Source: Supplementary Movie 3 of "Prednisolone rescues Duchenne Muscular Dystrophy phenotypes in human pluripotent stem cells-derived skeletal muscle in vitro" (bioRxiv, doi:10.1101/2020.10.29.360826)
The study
The authors turn human induced pluripotent stem cells into skeletal muscle fibres in culture and compare lines with and without mutations in the dystrophin (DMD) gene, including their structure, contraction and calcium handling.

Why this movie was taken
It is part of the calcium comparison between isogenic lines. Three representative dishes are shown side by side, labelled left to right: NCRM1 (wild-type parent), DMDI (exon 52 deleted) and DMDII (stop codon in exon 52). Cells carry the blue-light-gated channel CheRiff (lentivirus), were differentiated for 7 days in parallel, and were loaded with the calcium dye CaSiR-1 AM. Colour is the dye's fluorescence change, dF/F, on a 'hot' scale (0 to 25%; black low, through red and yellow, to white high). The central region is stimulated with 20 ms pulses of 470 nm light at 0.5 Hz, marked by cyan overlays. Clock printed in seconds, 0.10 to 11.95; stated acquisition 20 Hz, playback half real speed. No scale bar; the microscope's full field is about 4.6 mm wide, but cropping is not stated.

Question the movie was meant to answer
How does calcium in the fibres of each line behave during repeated light stimulation, and does it differ between lines?

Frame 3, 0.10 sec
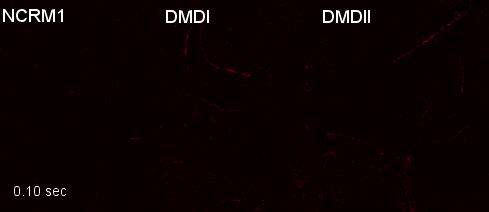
These dishes hold multinucleated human muscle fibres that CheRiff makes excitable by light. A blue pulse should open CheRiff and let cations in, depolarising the membrane. In skeletal muscle generally, the voltage sensor Cav1.1 then opens RyR1 and the sarcoplasmic reticulum (SR) releases calcium, which drives contraction until SERCA pumps it back. CaSiR-1 reports the rise in cytosolic calcium, and its far-red excitation lets it be read without driving CheRiff. Dystrophin ties the actin cytoskeleton to the membrane complex that anchors the fibre to its matrix. In other dystrophic muscle, its loss has been linked to leaky membranes, abnormal calcium entry and altered SR release or uptake. One pulse every two seconds therefore tests both how much calcium each line releases and whether it clears before the next.

At 0.10 s the fibres are at rest: no stimulus overlay is present, and nearly all of each dish sits at baseline. Faint signal picks out a few elongated fibres in DMDI and DMDII, with less in NCRM1. This could be slight spontaneous calcium activity, small movements or noise, so I would not read it as a line difference. Because dF/F is relative to each dish's own baseline, matching darkness does not show that resting calcium is equal.

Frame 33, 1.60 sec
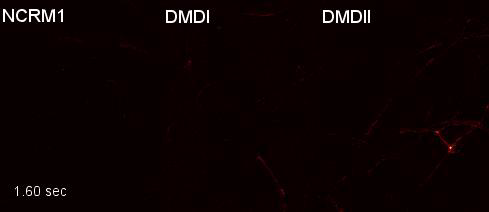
Individual fibres in the two mutant dishes now show brief, local signals out of step with one another, probably spontaneous calcium activity rather than a light-driven response, since no stimulus overlay is visible and no dish brightens as a whole. In DMDII, one fibre lights at 0.35 s and fades within about half a second. Another brightens first in one segment, then along much of its length by 1.35 s, and is dimming by 1.60 s as a neighbouring branched group flares, brightest at a junction. DMDI flickers more weakly; NCRM1 stays almost silent, with only faint traces late on.

The fibre-shaped, successive signals make pure noise less likely than I first allowed. Spontaneous depolarisation or SR release through RyR1 could produce them, as could membrane calcium leak. Twitching could also shift fibres and create apparent dF/F, especially at the junction. The mutants look more active at rest, but one dish per line cannot pin that on dystrophin loss.

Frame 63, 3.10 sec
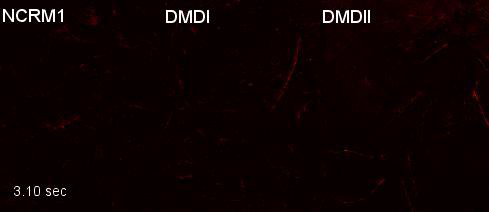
Fibres in all three dishes are now active one by one without a shared onset, so this still looks spontaneous. No overlay is visible, and although a brief pulse could have been missed, the scattered timing argues against a light-driven response. In DMDII, the flare at the branched group is joined by a long adjoining fibre that is dark at 1.65 s and lit along most of its length at 1.70 s. A slow, diffusion-driven calcium wave could not cover that length in 0.05 s, so an action potential triggering SR release is the better explanation. Its signal fades over roughly a second, as SERCA reuptake would predict, but dark fringes beside it suggest the fibre also twitches, which distorts dF/F.

DMDI fibres take turns too: a curved one fades soon after 2.10 s, while another is lit from about 2.50 s. An NCRM1 fibre lights by 2.10 s and stays faintly lit, so my description of that dish as almost silent no longer holds: spontaneous activity does not require dystrophin mutation. DMDII still has the strongest event.

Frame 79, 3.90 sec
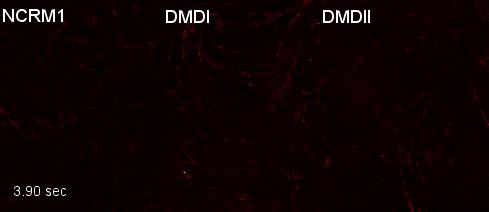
Calcium activity keeps passing from fibre to fibre in all three dishes. In DMDI, a long fibre lit since about 2.50 s is still fading when a thin, bent fibre lights at 3.40 s, holds for about a quarter second and then dims. Several fibres near its upper end, including a long curved one, come up between 3.60 and 3.90 s. Neighbours rising close together could reflect electrical coupling or shared mechanical pull, or just coincidence; twitching fibres may also drag quiet ones and create apparent dF/F. Still no overlay is visible and the other dishes do not join in, so a light response remains unlikely.

In DMDII, a fibre that was faint at 3.10 s brightens within about 0.15 s and then decays more slowly, with nearly half its peak left at 3.90 s. An edge fibre lit from about 3.05 s also fades slowly. This fast-rise, slow-fall shape is expected of SR release followed by SERCA reuptake. NCRM1 fibres also take turns, one fading as another, dark until 3.40 s, peaks near 3.65 s. All three lines can therefore raise and clear calcium spontaneously, and by 3.90 s DMDII no longer leads clearly.

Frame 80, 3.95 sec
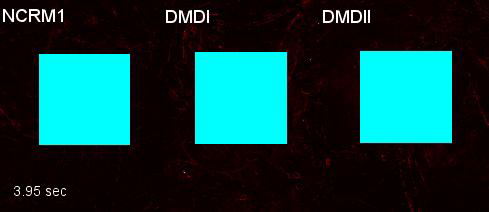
The first visible light pulse now reaches the central fibres of all three dishes, switching the experiment from spontaneous to driven activity. CheRiff should open within milliseconds, and inward cation current should depolarise the illuminated membrane. If it reaches threshold, an action potential would engage Cav1.1 and RyR1 within a few more milliseconds. The overlay hides exactly those fibres, so whether calcium has begun to rise there cannot be judged in this frame.

Outside the lit squares, fibres keep the same faint, scattered signals they had 0.05 s earlier, with no shared rise in any line. That is expected this early: the 20 ms pulse fits within one frame interval, and CaSiR-1 fluorescence may still be climbing. Just before the pulse, the central fibres were near baseline in every dish, so a synchronous rise confined there, or running out along fibres that cross its edge, would be the signature of a driven response.

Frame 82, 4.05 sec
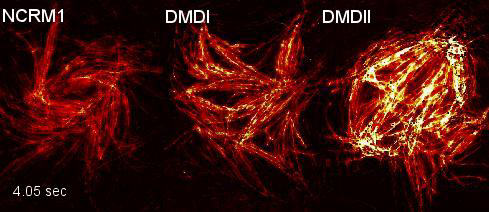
Fibres in all three dishes now fire together: CheRiff depolarisation has evidently crossed threshold, and Cav1.1-triggered SR release through RyR1 is the likely main source of the calcium. By 4.00 s the central fibres are lit in every line, and by 4.05 s they are brighter still, so calcium (or CaSiR-1's report of it) keeps rising after the overlay is gone. Direct light leak would not do that or trace fibres.

The signal already runs past the illuminated square along fibres that appear to cross its edge, including a long bundle in NCRM1 and several in DMDII. This fits action potentials carrying excitation down each fibre, while much of the surrounding dish stays dark, arguing against culture-wide spread.

DMDII responds most strongly, reaching the top of the scale, then DMDI, then NCRM1. CheRiff expression, maturity, dye loading or resting calcium could set that order, so it cannot yet be assigned to dystrophin. Speckled, saturated fibre junctions may also include contraction artefact.

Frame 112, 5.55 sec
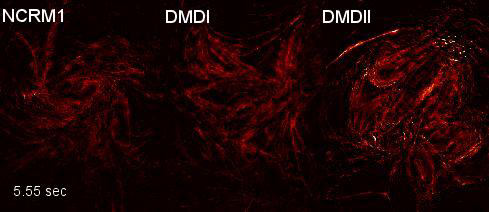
Fibres in all three lines are now clearing the released calcium, presumably mainly through SERCA pumping it back into the SR. The response peaks at 4.15 s in every dish, 0.20 s after the pulse, has lost about a tenth by 4.30 s, and reaches half near 4.9 s in both mutants and 5.1 s in NCRM1. At 5.55 s every dish still glows above its pre-pulse level, so the next pulse, due near 5.95 s, may arrive before recovery is complete. CaSiR-1 unbinding could stretch this tail.

DMDII keeps the most residual signal in absolute terms, but relative to its own peak it keeps the least (about 21%, against 26% in DMDI and 31% in NCRM1). Its larger tail is therefore no evidence of slower uptake. Clipping cuts its peak and so would make its decay look slower, although movement inflates the peak and works the other way. One central DMDII segment does lag its neighbours.

Contraction follows calcium: from about 4.05 s, smooth fibres break into bright and dark speckle, strongest at DMDII's junctions, as expected when fibres shift, so lingering speckle there is not reliable calcium.

A fibre along DMDII's outer edge, across the dish from the upper junction, rises only weakly with the pulse, then doubles between 4.70 and 4.85 s and fades slowly. That sharp rise and slow fall resembles a delayed action potential more than mechanical pull.

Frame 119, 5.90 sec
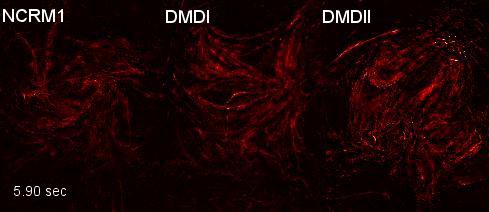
Fibres in all three lines keep clearing calcium, now slowly: central signal dims only modestly over 0.35 s, and every dish still sits above its pre-pulse level just before the second pulse is due. The fast phase of recovery is over. The tail probably reflects SERCA working on a small remaining load, with slow release from buffers and CaSiR-1 also contributing.

DMDII's lagging fibre segment does recover, losing about a third of its signal, though it still stands near twice its bright neighbours, so its clearance is delayed rather than blocked. The outer-edge fibre also fades. The bright specks at DMDII's upper junction fade too, by about a third, so they are shrinking with the rest of the response. Their sharp, scattered form still fits fibres sliding back toward their starting position better than retained calcium.

In DMDI, a short bent fibre and a longer curved one beside it light between 5.70 and 5.80 s, with no overlay. This is probably spontaneous firing, though a twitch could contribute. If it is release, some fibres can fire again before the dish has fully recovered.

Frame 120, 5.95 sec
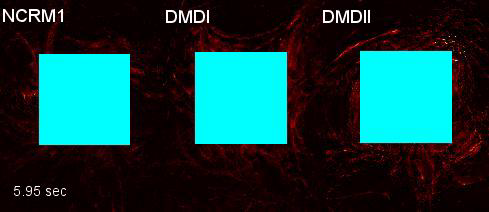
The second light pulse now reaches the central fibres of all three lines, two seconds after the first, and this time it meets muscle that has not fully recovered. CheRiff should again depolarise the lit membrane, but the calcium released will depend on how far the SR has refilled and how far RyR1 and the membrane's sodium channels have recovered. Two seconds is normally ample for the channels, so SR refilling and leftover cytosolic calcium are the likelier limits.

The overlay hides the lit fibres, and those outside show no clear shared rise: NCRM1's crossing fibres and DMDII's outer fibres hold their residual glow at the level of the frame before. DMDI's side bundles look very slightly brighter, a change too small to separate from encoding beside the overlay. As with the first pulse, any response should appear in the next frames. Because calcium starts above its original baseline, the second response should be judged by its added rise as well as its peak, especially in DMDII, whose first peak was partly clipped.

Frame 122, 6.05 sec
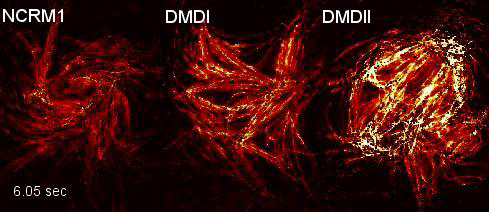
Fibres in all three lines fire again, so two seconds is enough for their membranes to regain excitability and for the SR to hold releasable calcium, even though cytosolic calcium had not returned to its pre-pulse level. The response is smaller, however. At 6.05 s the signal added by this pulse is about 60% of that added at the same moment of the first response in NCRM1, and just over 70% in both mutants. The loss appears in unclipped DMDII fibres too. Incomplete SR refilling, partly inactivated RyR1 or CheRiff, or buffers and dye already holding calcium could each reduce it.

Lit fibres have made roughly half of their rise by 6.00 s, while those far beyond the square, such as DMDII's lower fibres, have made only about a sixth and then catch up by 6.05 s. Excitation therefore takes perhaps 20 ms to reach them. A diffusion-driven wave would cover only micrometres in that time, so conducted action potentials remain the better explanation, though other cultured muscle conducts at 0.2 to 1.1 m/s (PMC6190753), so these fibres may conduct slowly or be recruited late.

The order repeats: DMDII, then DMDI, then NCRM1. That makes it a stable property of these dishes, but not necessarily an effect of dystrophin loss. Speckle is already growing at fibre junctions, suggesting that contraction has begun and is distorting dF/F there.

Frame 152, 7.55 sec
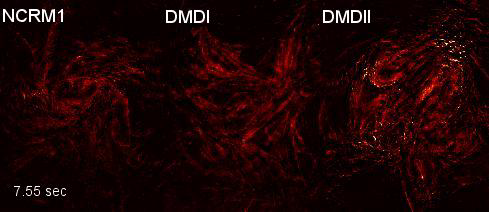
Fibres in all three lines clear calcium a second time, presumably again mainly through SERCA, and the course resembles the first response: a peak at 6.15 s, a high signal to about 6.30 s, a fall over the next second, then a dim tail. All three dishes dim together. By 6.50 s each has lost 15 to 25% of its peak, and NCRM1, not DMDII, is slowest to half. DMDII still looks brightest at 6.55 s because it started highest, with part of its area near the top of the scale.

Within DMDII, the central fibre segment that lagged before again outlasts its neighbours. That repeat suggests a local property, such as fewer SERCA pumps, more buffering or a larger calcium load. Junction speckle also persists, consistent with incomplete relaxation.

A different DMDII edge fibre, just outside the upper junction, jumps between 6.30 and 6.40 s and fades by about 7.40 s. The outer fibre that fired late at about 4.75 s, across the dish, shows only a weak rise this time and no delayed jump. Late firing is thus a property of several edge fibres and can fail on a given pulse. Patchy conduction would explain that, as when action potentials fail at branch points of cultured myotubes (PMC5095645).

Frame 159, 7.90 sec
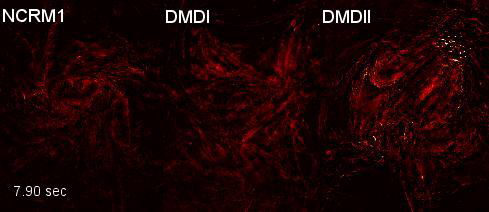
Fibres in all three lines are in the slow tail of calcium clearance again, probably with SERCA removing a small remaining load while buffers and CaSiR-1 give up theirs. Signal falls only gradually over 0.35 s, and every dish still glows along its fibres just before the third pulse, due near 7.95 s. Incomplete recovery within two seconds is thus shared by wild-type and mutant dishes. DMDII retains most in absolute terms, but the smallest share of its peak. No dish stands clearly above its level before the second pulse, so leftover calcium is not accumulating across the culture.

DMDII's slow central segment dims steadily toward its neighbours but remains the brightest smooth stretch of fibre. As after the first pulse, its clearance is delayed rather than blocked. The specks at the upper junction fade by about a fifth, but more of them remain than before the second pulse, suggesting that these fibres slide back less completely each time.

The bent DMDI fibre that lit on its own before the second pulse stays dim now, so that event does not simply recur at a fixed point in the cycle.

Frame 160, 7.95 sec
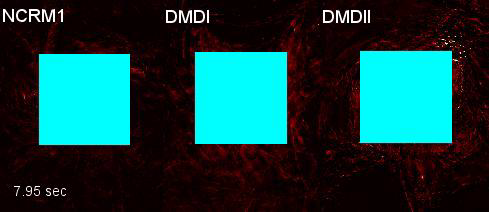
The central fibres of all three lines now receive their third light pulse, again before the previous response has fully cleared. CheRiff should be depolarising the lit membranes, but the overlay hides those fibres, so this frame cannot show whether release has begun.

Fibres outside the light show no clear shared rise: NCRM1's crossing bundle and DMDII's outer fibres keep their residual glow almost unchanged, and DMDI's side bundles look slightly brighter, by too little to separate from encoding beside the overlay. The blue light therefore produces no obvious immediate signal in unlit fibres, as expected if they must wait for conducted excitation. The specks at DMDII's upper junction also stay put, so no new contraction is evident there yet.

The second pulse added less signal than the first, so this one tests whether the loss continues. A further fall would suggest progressive SR depletion or CheRiff desensitisation, whereas a similar rise would mean that release and refilling have settled into balance.

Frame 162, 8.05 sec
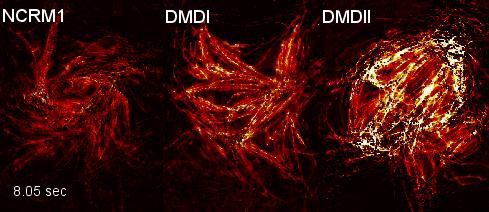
Fibres in all three lines fire a third time. The signal added by 8.05 s is within about 10% of that added by the second pulse in every dish, so most of the loss happened between the first and second responses. That suggests release and SR refilling are settling toward a steady cycle rather than running down. Because action potentials are all-or-none, CheRiff's current could still have weakened unseen, provided it reaches threshold. Each dish lights along its fibres by 8.00 s and brightens further by 8.05 s, including NCRM1's crossing bundle and fibres beyond the light in both mutants.

The steps of excitation-contraction coupling partly separate here. DMDI's fibres are mostly smooth at 8.00 s, then beaded along their edges and where they converge at 8.05 s; NCRM1's speckle likewise grows where its crossing bundle joins the central fibres. This suggests that shortening follows calcium release within about 0.1 s of the pulse. DMDII's lower junction is speckled at 8.00 s, but specks were already there before the pulse, so this is unrecovered displacement brightening again and does not show that its fibres contract sooner.

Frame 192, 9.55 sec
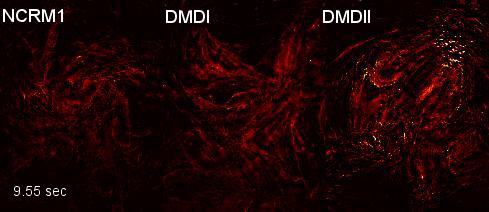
Fibres in all three lines clear calcium a third time, again probably mainly through SERCA, with no obvious build-up. Signal peaks near 8.15 s, stays high to 8.30 s, falls over the next second and is a dim residue by 9.55 s. The three dishes fall in step: by 8.50 s DMDII has lost about a fifth of its peak, between NCRM1, which falls least, and DMDI. DMDII stays brighter because it starts higher.

DMDII's central segment lags again, still near mid-scale at 9.30 s when its neighbours are dim. Three repeats make a lasting local property likely, though not one shared by the whole mutant dish. The upper junction keeps its specks longest, consistent with incomplete relaxation.

The smooth DMDII outer fibre that fired late at 4.75 s, and missed the second pulse, now jumps between 8.10 and 8.25 s and fades slowly. The edge fibre beside the upper junction, which jumped late after the second pulse, gives only a smaller rise with no delayed jump this time. The two therefore do not fire late on the same pulses, which argues against one shared pull and favours intermittent, delayed excitation, although spontaneous firing that happens to follow the pulse is not excluded.

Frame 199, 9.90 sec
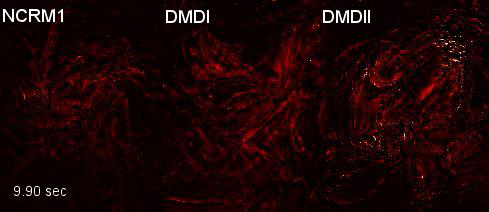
Fibres in all three lines are again in the slow tail of clearance, probably with SERCA removing a small remaining load, and none is back to baseline just before the fourth pulse, due near 9.95 s. DMDII's slow segment loses about a quarter of its signal and stays the brightest smooth fibre. The junction specks above it fade only slightly faster than the fibres, and about twice as many remain as before the second pulse, so displacement is probably accumulating there while calcium across the dish is not.

A long fibre at DMDI's lower edge, far from the centre, departs from this decline. It appears as a thin line from 9.60 s and strengthens along its length to 9.90 s, with no overlay. That is slower than the driven rise, which is mostly done within about 0.1 s, so it could be spontaneous SR release that builds gradually. Its thin, edge-like start also fits a fibre being shifted by movement. A fainter curved line emerges in lower DMDII by 9.90 s, with the same ambiguity.

The DMDII outer fibre that fired late after the third pulse keeps fading and does not fire again before the fourth.

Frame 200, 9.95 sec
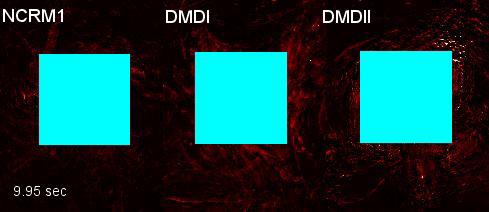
The central fibres of all three lines receive their fourth pulse, on the same two-second schedule and again on top of uncleared calcium. CheRiff should be depolarising the lit membranes, but the overlay hides them, so release cannot be judged yet.

Fibres outside the light show no clear shared rise. NCRM1's crossing bundle and DMDII's lower fibres keep a residual glow close to that of the frame before, DMDI's side bundles look slightly brighter by too little to interpret, and DMDII's upper-junction specks stay in place, so nothing there suggests new contraction yet.

DMDI's long lower-edge fibre keeps most of its strength: one half is unchanged and the other only a little weaker after one 0.05 s frame. It is therefore not cleared as the pulse arrives, which suits either a slow calcium rise or a fibre held in a shifted position. The next frames can help: if this fibre is excited by the driven response, it should brighten with the rest; if it only marks displacement, it should change when its neighbours contract.

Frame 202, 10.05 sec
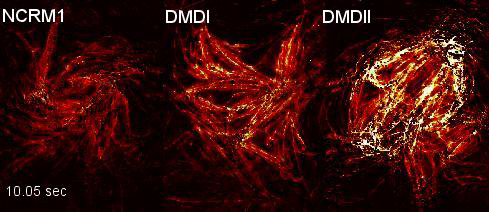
Fibres in all three lines fire a fourth time, so every pulse so far has brought the membrane to threshold and found releasable calcium in the SR. Central fibres light by 10.00 s and brighten by 10.05 s, again strongest in DMDII and weakest in NCRM1. The signal added by 10.05 s is close to that of the third pulse but only about half of the first in NCRM1, and two thirds to 70% in the mutants. The early loss has held rather than reversed. DMDII's brightest smooth fibre at 10.00 s is probably the slow-clearing segment, whose leftover calcium gives it a head start.

Fibres beyond the light, especially DMDII's lower bundle, are faint at 10.00 s and clear at 10.05 s. They have made a smaller share of their own rise than the lit fibres, and the share shrinks with distance, so the lag is a real delay in excitation and not just a weaker signal.

Speckle again grows at NCRM1's crossing junction and beads DMDI's fibres by 10.05 s, as expected when shortening follows release; DMDII's specks partly remain from before the pulse.

DMDI's lower-edge fibre neither brightens with the response nor disappears, so the driven excitation probably does not reach it.

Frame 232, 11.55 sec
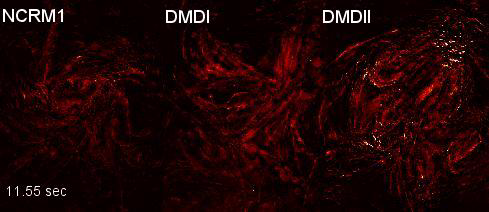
Fibres in all three lines clear calcium for a fourth time, still probably through SERCA, with no clear build-up of residual signal. The response peaks at 10.15 to 10.20 s, and by 10.50 s all three dishes are falling, with NCRM1 again slowest to half its peak. DMDII's central segment lags again: it stays well above its neighbours at 11.05 s and is still brighter at 11.55 s. This supports a fixed local limit on uptake or a larger local load.

Specks linger at DMDII's upper junction, but a few also persist among NCRM1's fibres, so incomplete relaxation does not appear unique to the mutants.

Both late-firing DMDII edge fibres jump this time, the one beside the upper junction between 10.20 and 10.30 s and the one across the dish between 10.40 and 10.50 s, each then fading over about a second. The first has now fired late after the second and fourth pulses, the other after the first, third and fourth. Their abrupt, smooth rise and slow decay look like calcium release triggered late and unreliably, as a branch point or weak coupling to a neighbour might allow. Late firing has not been seen without a recent pulse, which makes purely spontaneous rhythm less likely.

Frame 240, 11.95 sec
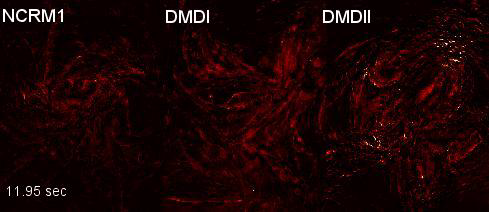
Fibres in all three lines end the movie still clearing calcium, with SERCA probably working on a small remaining load. Signal along the fibres dims slowly over 0.4 s, and no fifth pulse is visible at 11.95 s. DMDII's slow segment also dims but remains its brightest smooth stretch, while the junction specks persist, again fitting incomplete relaxation.

DMDI's long lower-edge fibre, which had partly faded, strengthens again by 11.65 s and stays up to 11.95 s, about two seconds after its first appearance and again late in recovery. This could be a delayed or spontaneous calcium rise, but its thin, paired edges also suit a fibre shifting as its neighbours relax. Two events cannot decide.

Across four pulses, all three lines answered every time and recovered incompletely, with no build-up of leftover signal across the dishes. The peak fell, mostly between the first and second pulses, by about a fifth overall in NCRM1 and DMDII and by 6% in DMDI. DMDII consistently gave the largest signal and NCRM1 the smallest, but relative to its peak NCRM1 was the slowest to clear. These dishes therefore give no sign of slower uptake in the mutants, and movement, partial clipping and single dishes prevent assigning the difference in size to dystrophin loss.

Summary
Human muscle fibres turn membrane excitation into calcium release and contraction. Before stimulation (0.10 to 3.90 s), individual fibres lit out of step, most strongly in the mutants but also in NCRM1, probably through spontaneous activity. At 3.95, 5.95, 7.95 and 9.95 s, light fell on the central fibres. CheRiff presumably depolarised them to threshold, letting Cav1.1 trigger SR release through RyR1. CaSiR-1 signal rose in every dish within 0.05 s of each pulse and peaked at about 0.2 s. Fibres beyond the light followed with a lag of perhaps 20 ms that grew with distance, which favours conducted action potentials. Speckle growing at fibre junctions suggests shortening soon after release. Signal fell to half in 0.75 to 1.05 s, probably through SERCA, then dimmed slowly. No dish regained its pre-pulse level within two seconds, yet every pulse brought another response. The signal added by the second pulse was clearly smaller than the first, and later pulses lost little more, so the cycle settled without leftover signal accumulating across the dishes. Movement probably contributes to both peaks and residual signal.

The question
The movie answers partly. It clearly shows that all three lines respond to each of four pulses, then recover most but not all of the way (4.05, 7.55, 9.55 and 11.95 s). The dishes also differ: the central signal peaks at about 11% in DMDII, 6% in DMDI and 4.6% in NCRM1 on the first pulse, and the order holds after each later one. Larger responses in mutants would fit other work, where electrical stimulation caused marked calcium influx only in DMD stem cell-derived myotubes (PMC4642533). Clearance does not follow the same order. DMDII keeps most signal in absolute terms but the smallest share of its peak, and NCRM1 is slowest to half-recovery after every pulse, so slower uptake in the mutants is not visible here. Movement and partial clipping in DMDII limit both comparisons. With one dish per line, the order cannot be assigned to dystrophin: CheRiff expression, maturity, fibre density or resting calcium could produce it. Relative dF/F also cannot compare resting calcium between lines.

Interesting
A central DMDII fibre segment clears late after all four pulses, still about twice its bright neighbours 1.6 s after each (bright at 7.55 and 9.55 s). It may have less SERCA, more buffering or a larger calcium load. I am fairly confident of the lag, not its cause. Ratiometric imaging with contraction blocked, then SERCA staining of the same segment, would test this.

Junction specks persist between pulses, strongest in DMDII but also present in NCRM1 (7.55 to 11.95 s). At DMDII's upper junction they fade between pulses, but about twice as many remain before the fourth pulse as before the second. Fibres may relax incompletely or slip at their attachments. Displacement is likely; slippage is a guess. Brightfield tracking, a longer rest and a myosin inhibitor would help separate these from retained calcium.

Two DMDII edge fibres fire late and unreliably: one about 0.8, 0.2 and 0.5 s after the first, third and fourth pulses, the other about 0.4 and 0.3 s after the second and fourth. Intermittent conduction, for example at branch points as in other cultured myotubes (PMC5095645), is my preferred guess; mechanical pull is less likely because the rises are abrupt and smooth. Blocking contraction should abolish a mechanical effect; simultaneous voltage imaging would reveal delayed firing.

